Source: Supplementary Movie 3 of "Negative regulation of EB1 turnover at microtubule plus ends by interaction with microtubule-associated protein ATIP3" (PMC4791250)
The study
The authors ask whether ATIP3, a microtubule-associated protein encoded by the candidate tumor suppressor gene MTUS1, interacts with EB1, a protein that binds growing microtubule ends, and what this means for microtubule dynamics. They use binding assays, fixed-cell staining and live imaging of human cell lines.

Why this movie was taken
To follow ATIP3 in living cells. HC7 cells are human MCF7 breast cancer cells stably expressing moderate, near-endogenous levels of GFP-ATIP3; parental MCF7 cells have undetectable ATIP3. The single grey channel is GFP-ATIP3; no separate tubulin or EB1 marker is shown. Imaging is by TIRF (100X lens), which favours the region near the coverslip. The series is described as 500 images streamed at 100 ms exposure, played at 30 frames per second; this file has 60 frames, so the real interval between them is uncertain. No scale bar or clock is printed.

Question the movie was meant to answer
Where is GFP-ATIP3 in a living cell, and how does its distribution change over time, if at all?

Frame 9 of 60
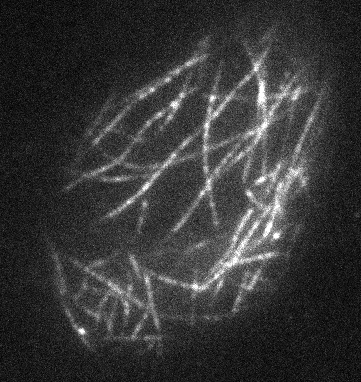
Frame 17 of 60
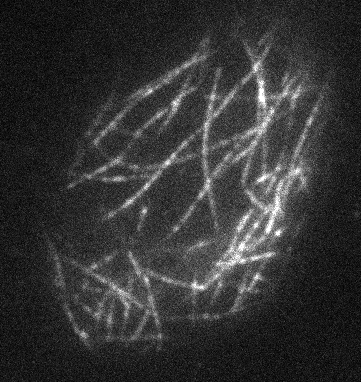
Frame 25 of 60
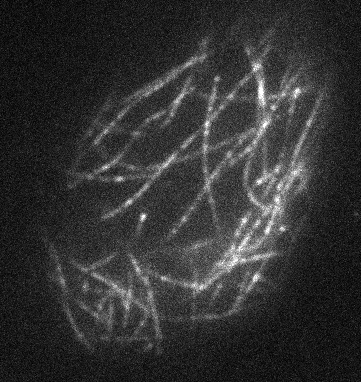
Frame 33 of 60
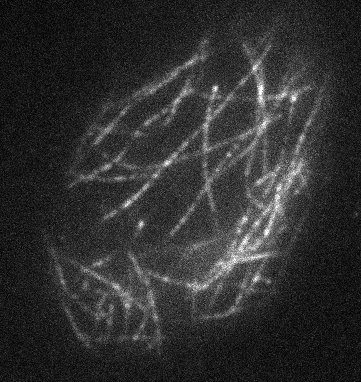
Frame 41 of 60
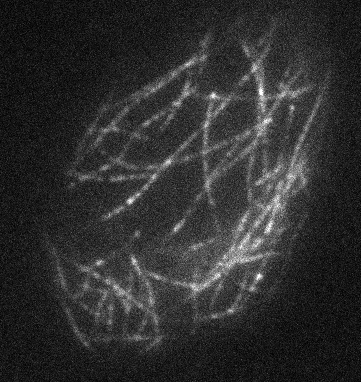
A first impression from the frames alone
ATIP3 gathers into a compact spot that follows retreating microtubule ends. Seen: three filaments lose length from one end while the rest of the shaft stays in place. A compact GFP-ATIP3 spot rides on the retreating tip, with coat ahead of it and none behind. On the isolated and upright filaments the tip starts faint and becomes brighter than the shaft as length is lost, although the whole field dims. Known: EB1 marks growing ends, and a lattice coat does not by itself predict tip enrichment during shrinkage. Inference: ATIP3 released from the shrinking lattice may be collected at the end, by diffusing ahead of it or by preferring the protofilament structure there. A few other proteins follow shrinking ends, but the background gives ATIP3 no such behaviour. Alternatives: a cargo-like particle moving along as the coat behind it is lost, or the end settling closer to the coverslip.

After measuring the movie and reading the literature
ATIP3 rides shrinking microtubule ends, as already published
In one cell, a tumour-suppressor protein that coats microtubules forms a bright spot on four ends that appear to be shrinking and travels back with them, which the source paper already reports and illustrates with two of the same filaments.

Two limits come first. There is no tubulin channel, so loss of coat cannot be proved to be loss of polymer. And the behaviour was not detected in the two other ATIP3 movies, which are denser and slower.

Within this one cell the observation is sound. GFP-ATIP3, normally an even coat, forms a compact spot at the retreating limit of 4 of 4 trackable filaments: the reader's three and one at far right. The field does not drift, frames do not repeat, and bleaching is a smooth 29%. A blind detector, looking for a brief peak at the moment coat disappears, finds all four and gives 109 hits forward against 44 with time reversed. Four usable ends that do not retreat are dimmer than their shafts, though a few ends show passing patches.

Following fixed lattice points as the spot passes is the most telling measurement. On the isolated filament the coat is 33-45 units before, 145 at passage, and zero within error eight frames later; upright and right filaments fall to 5-15. A cargo on a surviving coated microtubule would leave coat behind. The oblique filament does keep signal behind, probably from neighbours, and does not help here. A moving punctum at lower left lacks the signature and shows that free particles occur.

Build-up is less general than the reader implied. On the isolated filament contrast rises about 2.5-fold in 24 frames, levels off and abruptly dims after frame 37, while coat just ahead is steady during the rise. The upright and oblique spots also brighten but cross bright regions; the right spot fades. At least two places lose coat with no clear spot. Mechanism is untested.

The paper made this movie to show exactly this. It states that ATIP3 'accumulates at the end of shrinking microtubules in living cells, highlighting its back-tracking behavior', and Supplementary Figure S2B arrows the isolated and upright filaments in the same cell. Figure 3A, fixed cells, shows only absence from growing ends. Dam1 and SKA1 are known to follow shrinking ends.

What remains is small. The printed time stamps and scale bar imply about 90 um/min, three times the paper's in vitro shortening, from fast biology or a timing error. And on 1 of 4 filaments the end speeds up as its spot dims; correlations are not significant in any filament, and the fading right spot does not speed up.

Verdict: a correct observation and reading, already in the source paper; low interest as a new finding.

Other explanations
1. ATIP3-bearing particle moved by a motor: about 10%. For: the implied 1.5 um/s is motor-like; a lower-left punctum moves onto another filament and fades without a retreating coat; coat remains behind the oblique spot. Against: coat goes to zero behind the isolated spot and nearly so on the upright and right ones. Test needed: tubulin; cannot be run. 
2. End settling nearer the coverslip: under 5% as the whole story, but it shapes intensities. Against: on the isolated filament the coat just ahead stays near 92 while the spot doubles (frames 4-28). For: coat ahead rises along the upright and falls along the right filament, in step with their spots. 
3. Bleaching, drift, repeated frames, display scaling: excluded. 
4. Filament crossings: contribute on the upright and oblique, not on the isolated filament.

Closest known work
PMC4791250 (opened, the source): same claim, same movie, two of the same filaments. Left over here: numbers only (build-up then plateau on one filament, two more filaments, an implied speed). 
PMC8147298 (opened, keyword passages): ATIP3 review; the passages returned cover KIF2A/Dda3 and microtubule dynamics, no further back-tracking data seen. 
PMC5079405 (opened, keyword passages): review of in vitro tracking of depolymerising ends by Dam1, SKA1 and, weakly, NDC80; same kind of behaviour, other proteins, purified systems. 
PMC4821239, PMC5674893, PMC9859758: search abstracts only, not opened; Dam1, kinetochore and +TIP-body tracking of shrinking ends.

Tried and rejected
Build-up on every shrinking end: rejected, the right spot fades. Brightness-speed link: not significant in 4 of 4. Lower-left punctum as a fifth retreating end: no coat loss, treated as a particle; it also appears in the time-reversed detector. Lower-right bright segment: among overlapping filaments, not counted. Repeat in Movies 1 and 2: none detected. Mass balance of spot against lattice lost: too noisy to use. Four of eight control ends were unusable.

